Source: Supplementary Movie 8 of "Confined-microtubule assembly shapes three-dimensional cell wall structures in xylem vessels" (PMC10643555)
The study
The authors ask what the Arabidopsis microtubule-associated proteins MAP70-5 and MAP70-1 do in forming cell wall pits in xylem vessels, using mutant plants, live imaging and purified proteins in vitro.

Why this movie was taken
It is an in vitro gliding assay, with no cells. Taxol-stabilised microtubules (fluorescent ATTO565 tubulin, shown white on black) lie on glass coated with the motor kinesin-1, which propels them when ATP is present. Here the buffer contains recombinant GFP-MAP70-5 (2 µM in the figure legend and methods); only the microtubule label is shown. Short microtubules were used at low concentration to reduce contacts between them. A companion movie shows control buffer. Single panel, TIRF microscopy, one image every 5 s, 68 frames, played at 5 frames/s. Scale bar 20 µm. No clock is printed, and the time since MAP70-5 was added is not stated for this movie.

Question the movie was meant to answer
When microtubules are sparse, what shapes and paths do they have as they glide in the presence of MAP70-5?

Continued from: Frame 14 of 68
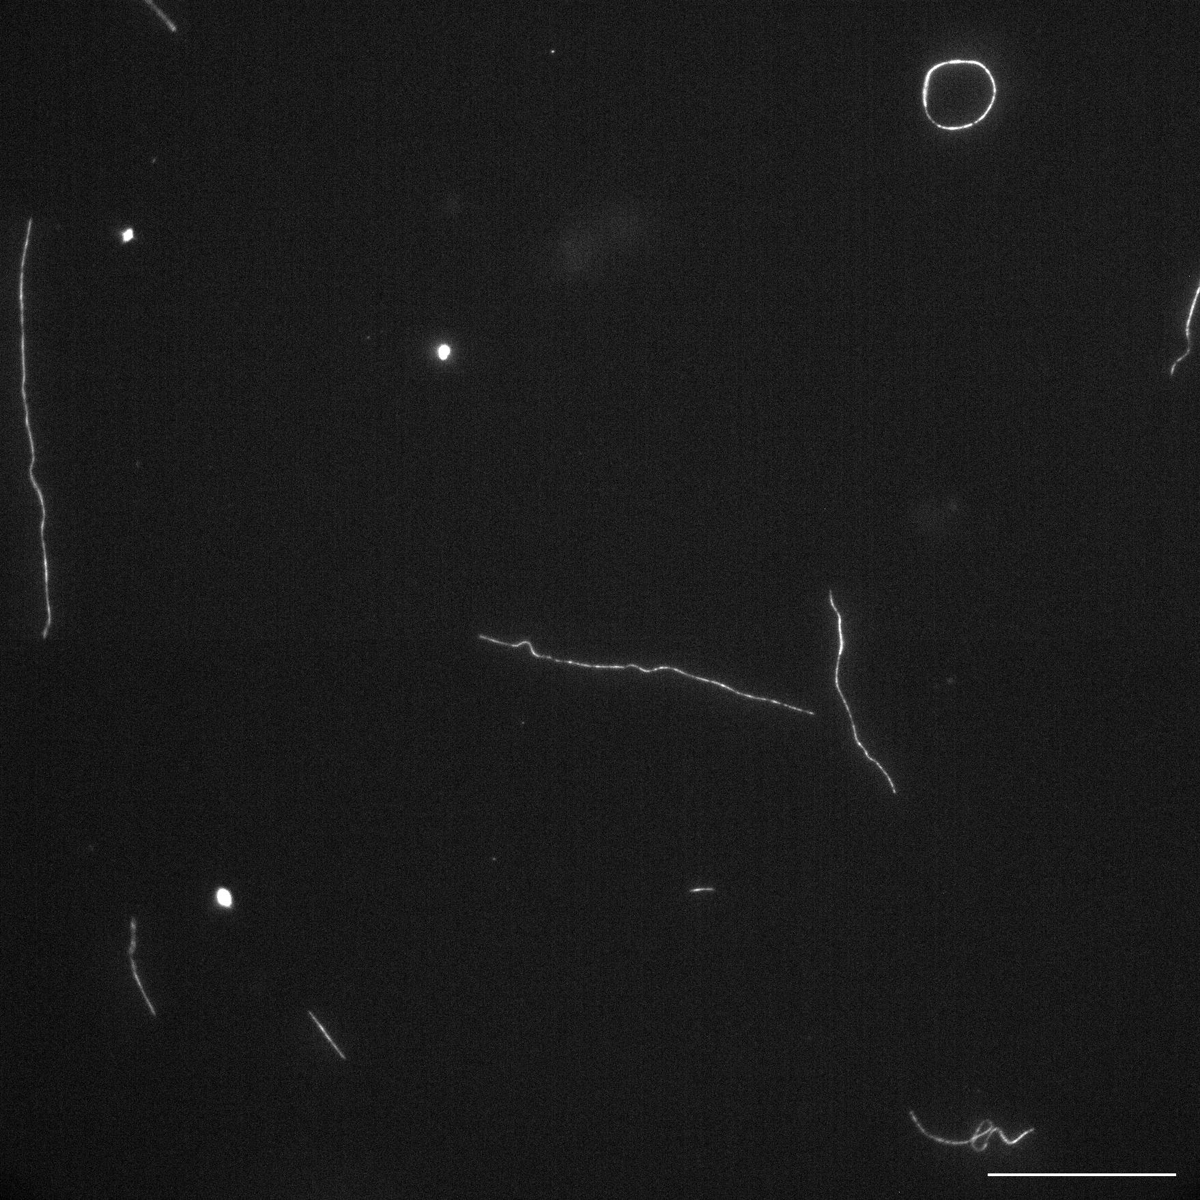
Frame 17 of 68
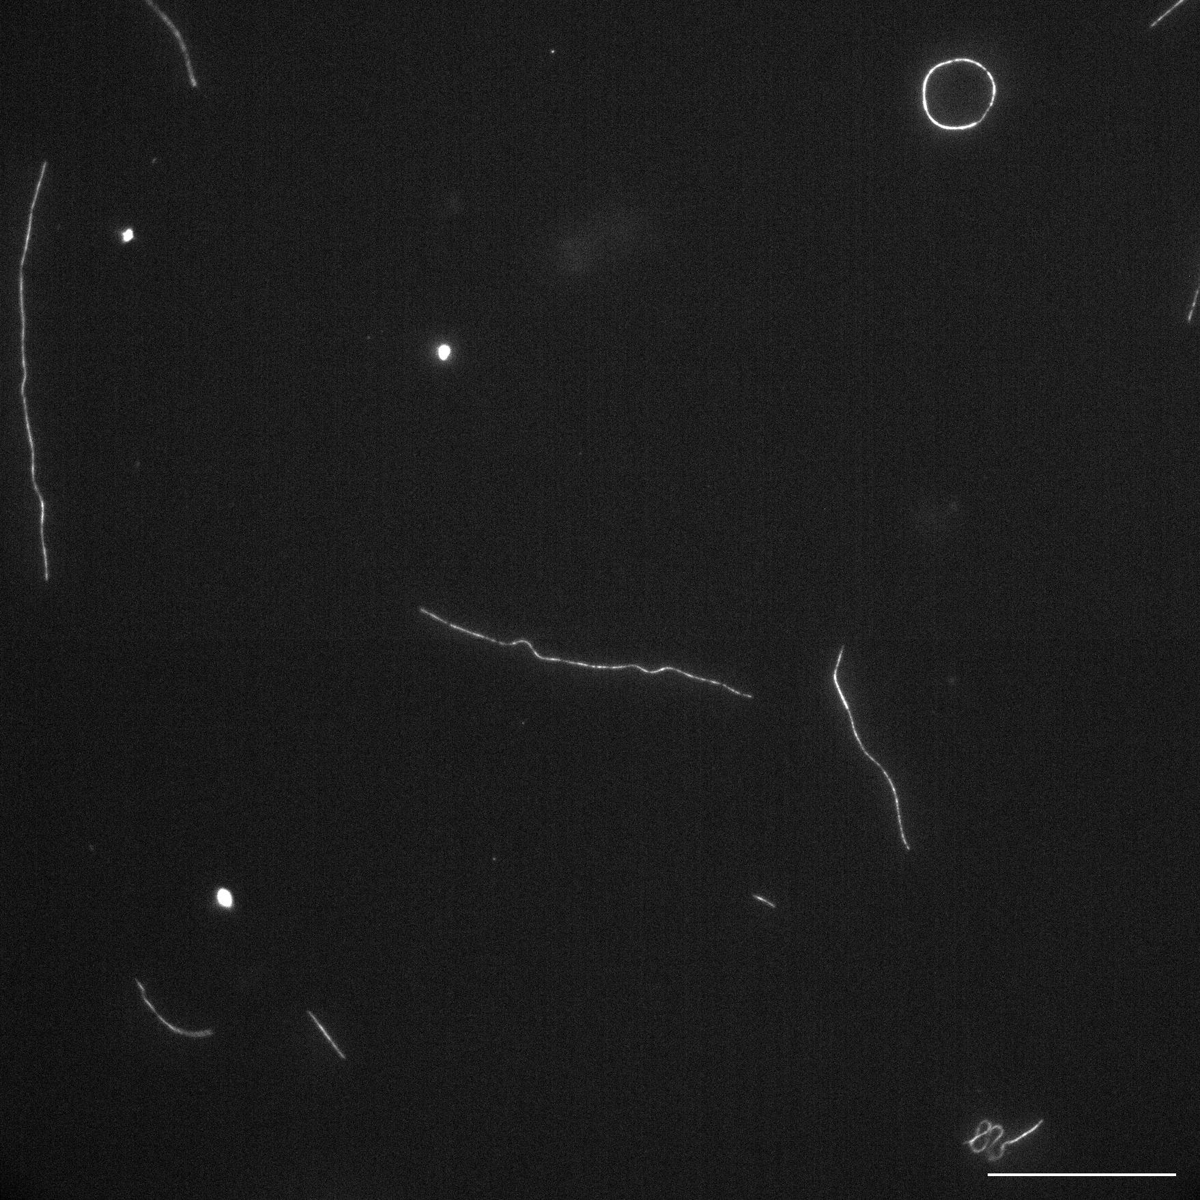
Kinesin-1 is threading microtubules through bends that stay fixed to the glass, even where compression made the bend. The long central filament's front now matches its tail at about 0.45 µm/s, while the kink keeps its place. The front has probably broken free, leaving motors to hold the bend as a track. The S-shaped filament's tail follows its own earlier curve in the same way.

Steering still has no fixed hand. The shortest filament, until now the most consistent anticlockwise turner, swings about 35° clockwise, while the filament at lower left turns about 70° anticlockwise without contact. This weakens the chiral idea but fits MAP70-5 promoting bending either way, or tips wandering between motors.

The hooked filament's rear arm is driven almost entirely into coils while its right end creeps forward about 1 µm, so that end is strongly retarded rather than fixed. The right-edge filament's tail straightens as it leaves, probably elastic recovery. The ring persists in place, its curvature showing no sign of relaxing.

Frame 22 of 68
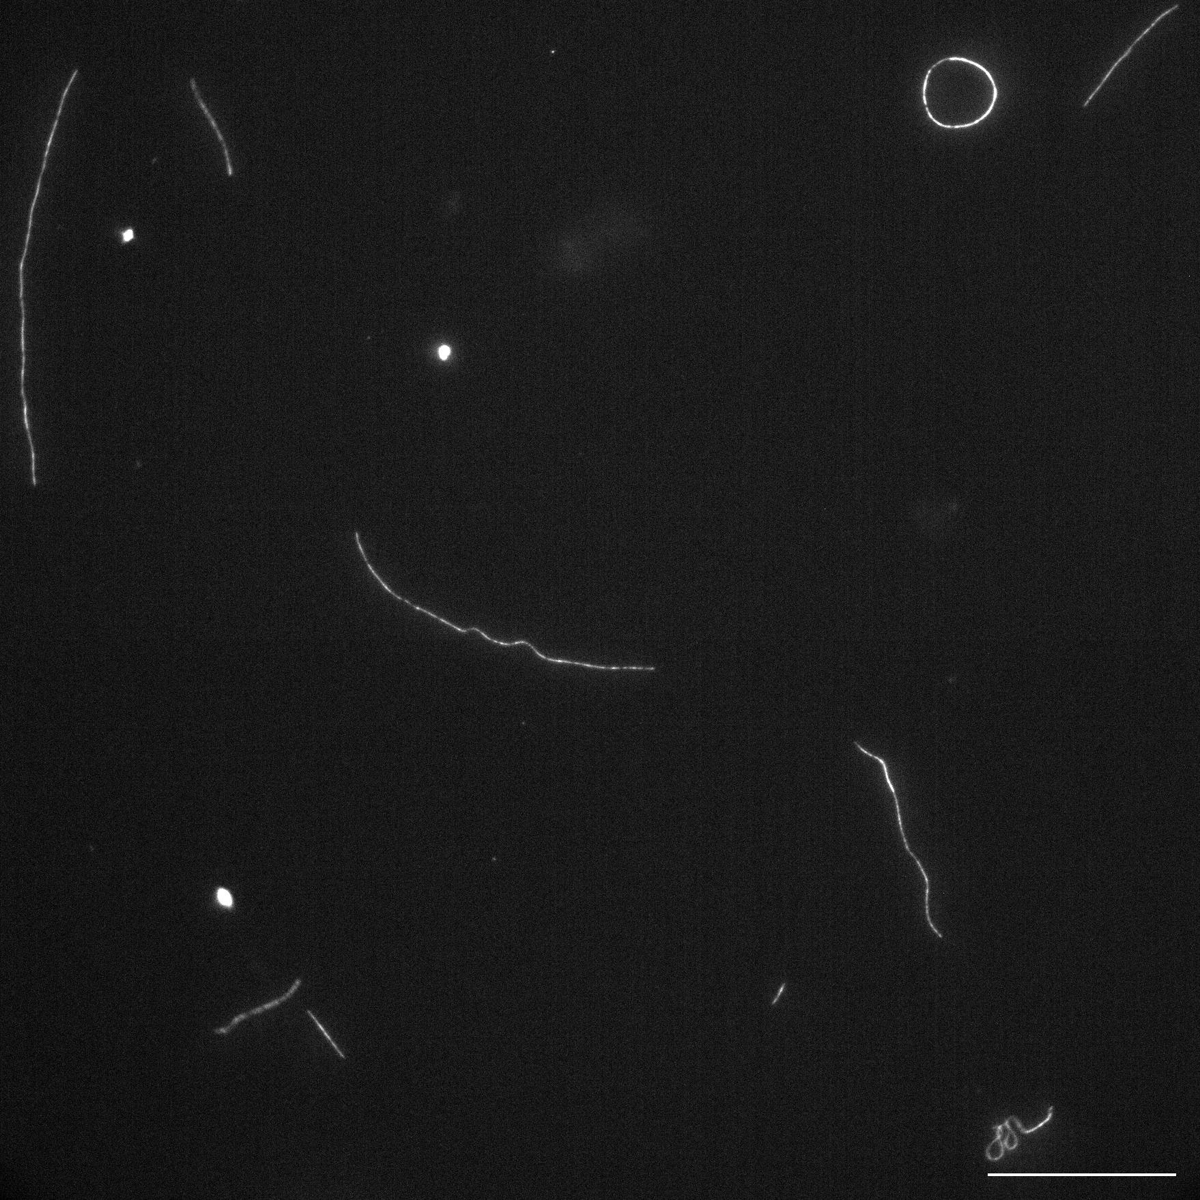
Kinesin-1 keeps sliding the microtubules at about 0.4 µm/s, and their turns now look sustained rather than jittery. The shortest filament swings about 90° clockwise in fairly even steps, without contact, along an arc of roughly 7 µm radius. Independent tip swings should look less regular, so a persistent bend, possibly favoured by MAP70-5, is plausible. Its earlier anticlockwise runs could be explained if a curved filament slowly rolls as it glides, though this is a guess. The long central filament's front also veers clockwise, while the lower-left one turns anticlockwise.

Motor-held tracks are not permanent, which qualifies my last note: a rear wave in the central filament flattens before its tail arrives, probably by elastic recovery, while its older kink stays put and a new wave forms ahead.

The hooked filament's front creeps only about 2 µm, and its coils shift with it, so they are probably loosely held. The ring circles about another half-turn without opening.

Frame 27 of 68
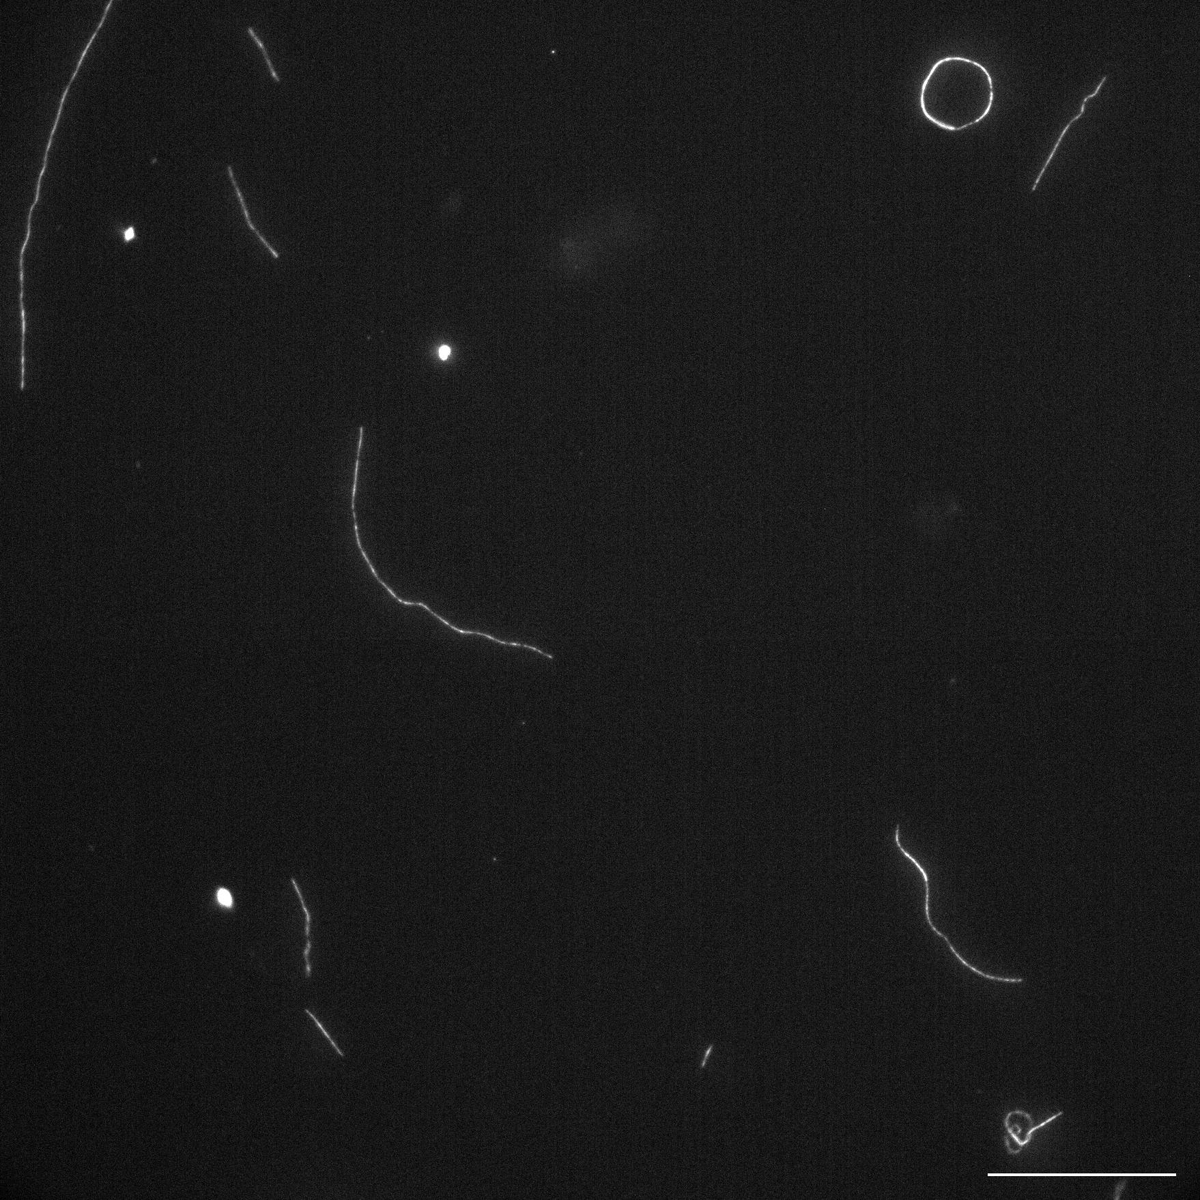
Kinesin-1 keeps every free microtubule gliding at about 0.4 µm/s, and most fronts are carving smooth, uncrowded arcs. The central filament keeps veering clockwise, while the lower-left one turns about 70° anticlockwise, and the S-shaped filament's front also swings anticlockwise, with its tail following the older waves.

The shortest filament turns another 45° or so clockwise, then reverses and turns back by a similar amount. Its bend is therefore less persistent than I suggested. Alternating runs lasting tens of seconds fit a curved filament slowly rolling, but tip swings between motors remain possible.

The lower-left filament passes the stuck straight one with at least 2.5 µm between them, so its turn is uncontacted and this encounter does not test crosslinking by MAP70-5. Beside the ring, a recently arrived filament's tail buckles, straightens and buckles again while its front advances steadily, probably compression and elastic release.

The hooked filament's front arm straightens as its coils gather into overlapping loops, consistent with loosely held coils. The ring keeps circling without opening.

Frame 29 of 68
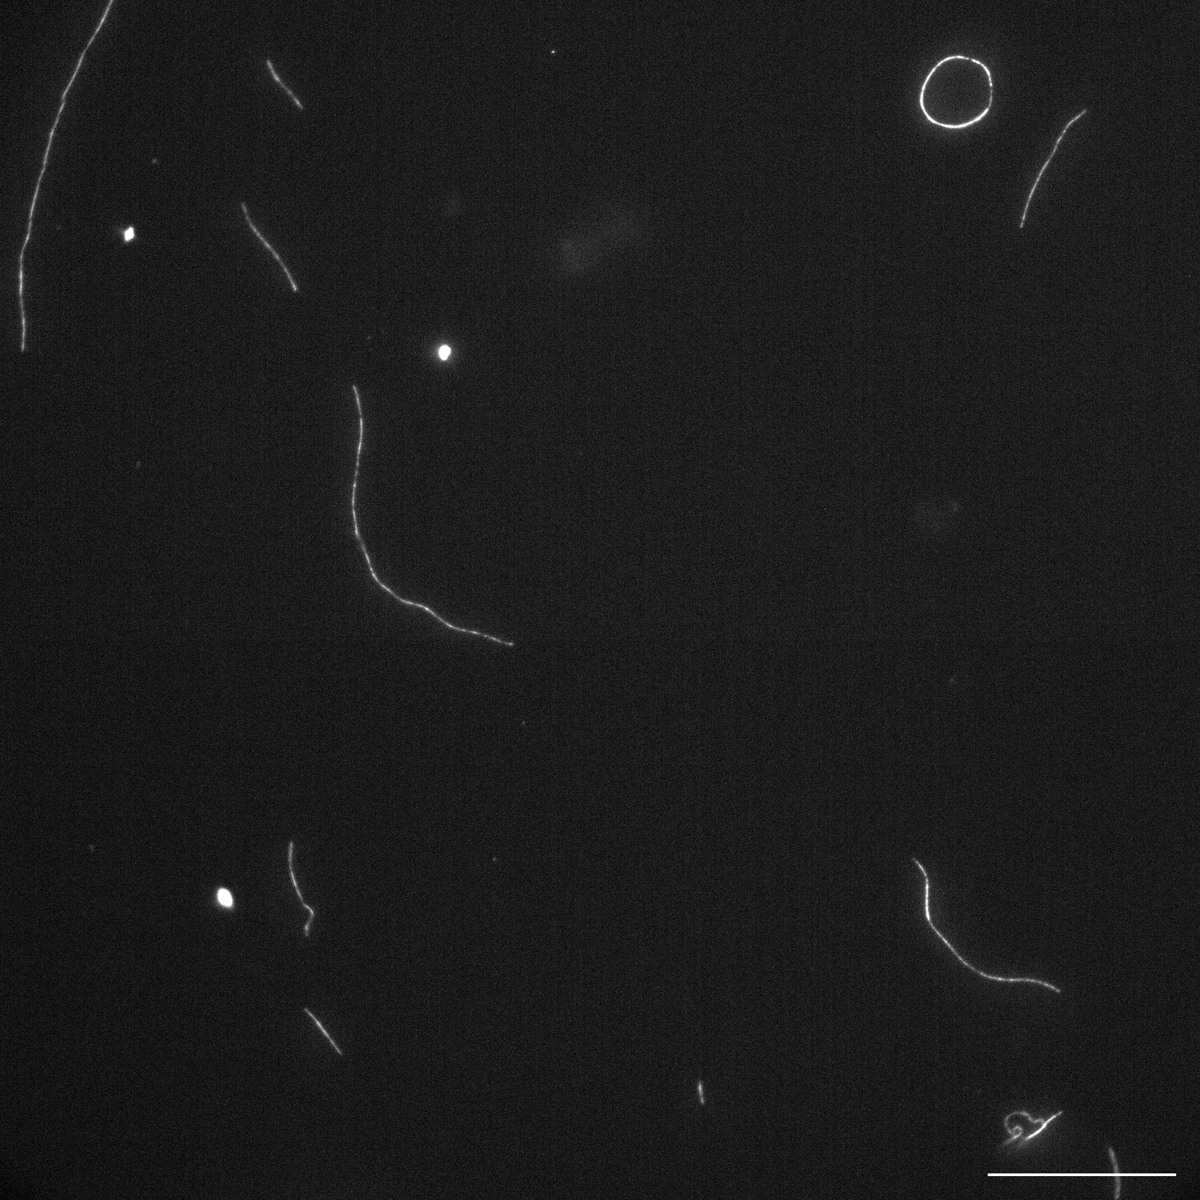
Kinesin-1 keeps driving the free microtubules at about 0.4 µm/s, and several of them reverse their turning without touching a neighbour. The central filament's front, which had veered clockwise, now curls anticlockwise, while the lower-left and S-shaped fronts switch from anticlockwise to clockwise. The shortest continues its return anticlockwise by another 30° or so. Each filament therefore does not keep one bend: slow rolling of a curved, MAP70-5-bound filament or wandering tips would both fit. Only the ring still circles one way, as its closed path would require.

Compression and release also continue. The lower-left filament's tail crumples into a sharp kink at a spot that stays put on the glass, probably where motors or a defect resist it. Beside the ring, the other filament's kinked tail springs straight late in the interval, consistent with elastic recovery.

The hooked filament's coils open abruptly around a nearly stationary front, leaving overlapping strands along its arm. This could be release of stored bending or breakage. A new microtubule glides in nearby.

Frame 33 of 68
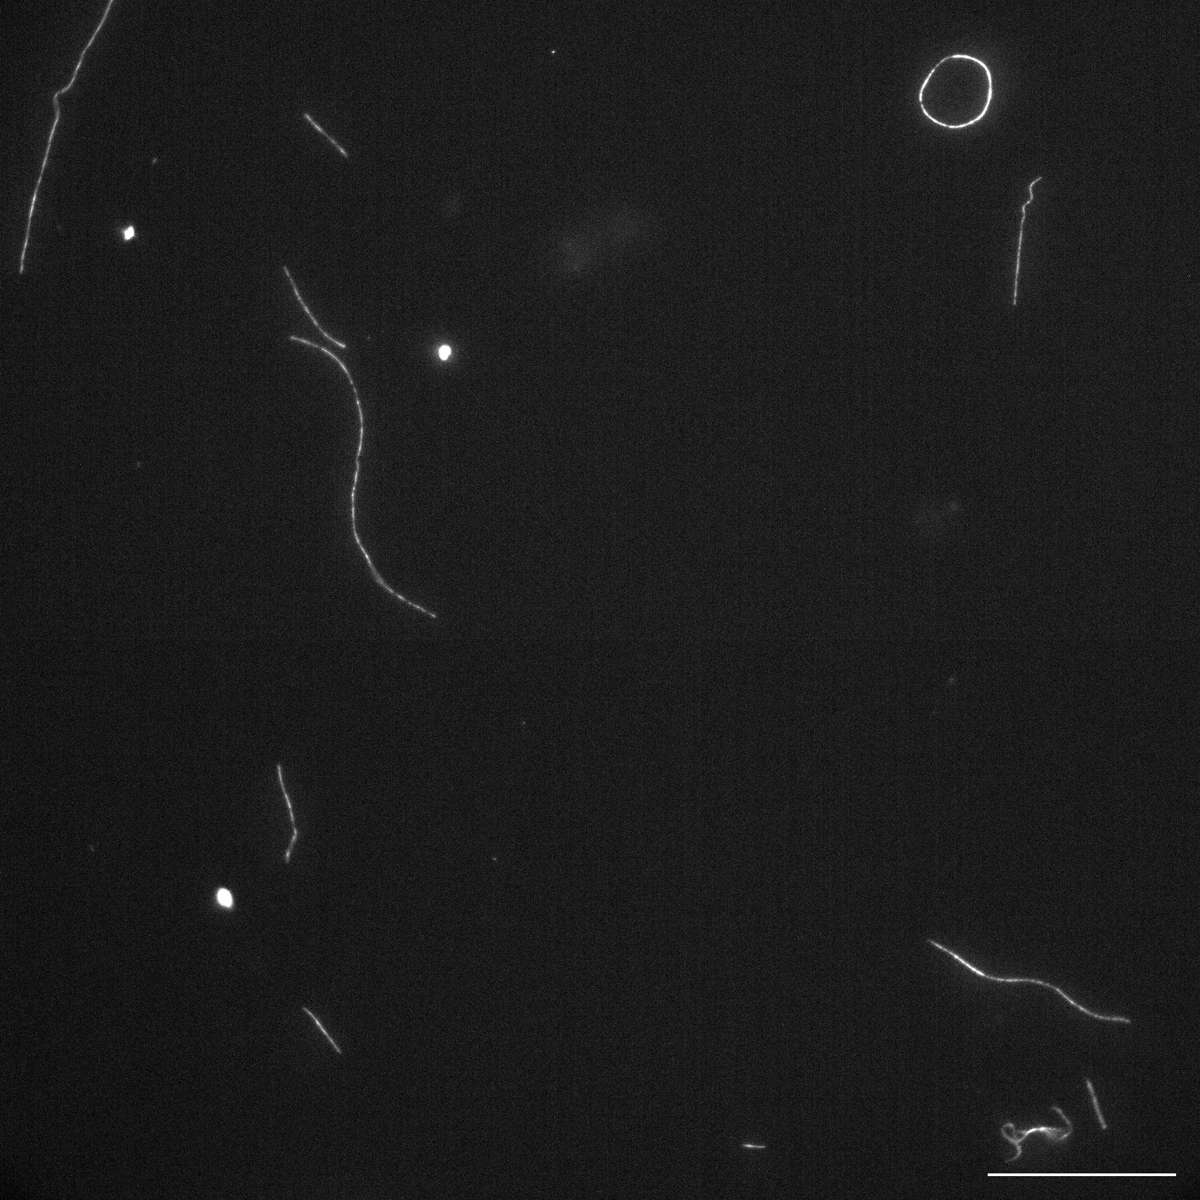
Kinesin-1 keeps driving the free microtubules at about 0.4 µm/s, and steering still arises without contact. The shortest filament turns another 90° or so anticlockwise in even steps, along an arc of about 6 µm radius. The central filament's front swings roughly 60° the same way. Such steady turns suggest a bend lasting tens of seconds, whether or not MAP70-5 stabilises it. The central front and a shorter oncoming filament pass within about 1 µm but do not clearly touch, so this does not yet test crosslinking.

Kinks grow where the rear outruns a resisted section. The upper-left filament develops one at a fixed spot, while the filament beside the ring crumples its tail as its front advances steadily. The lower-left kink opens, then another forms farther along, so resistance is not confined to one defect.

The hooked filament's right end now curls too, while its coils keep rearranging, consistent with loose attachment. The newcomer glides past uncaught. The ring stays closed.

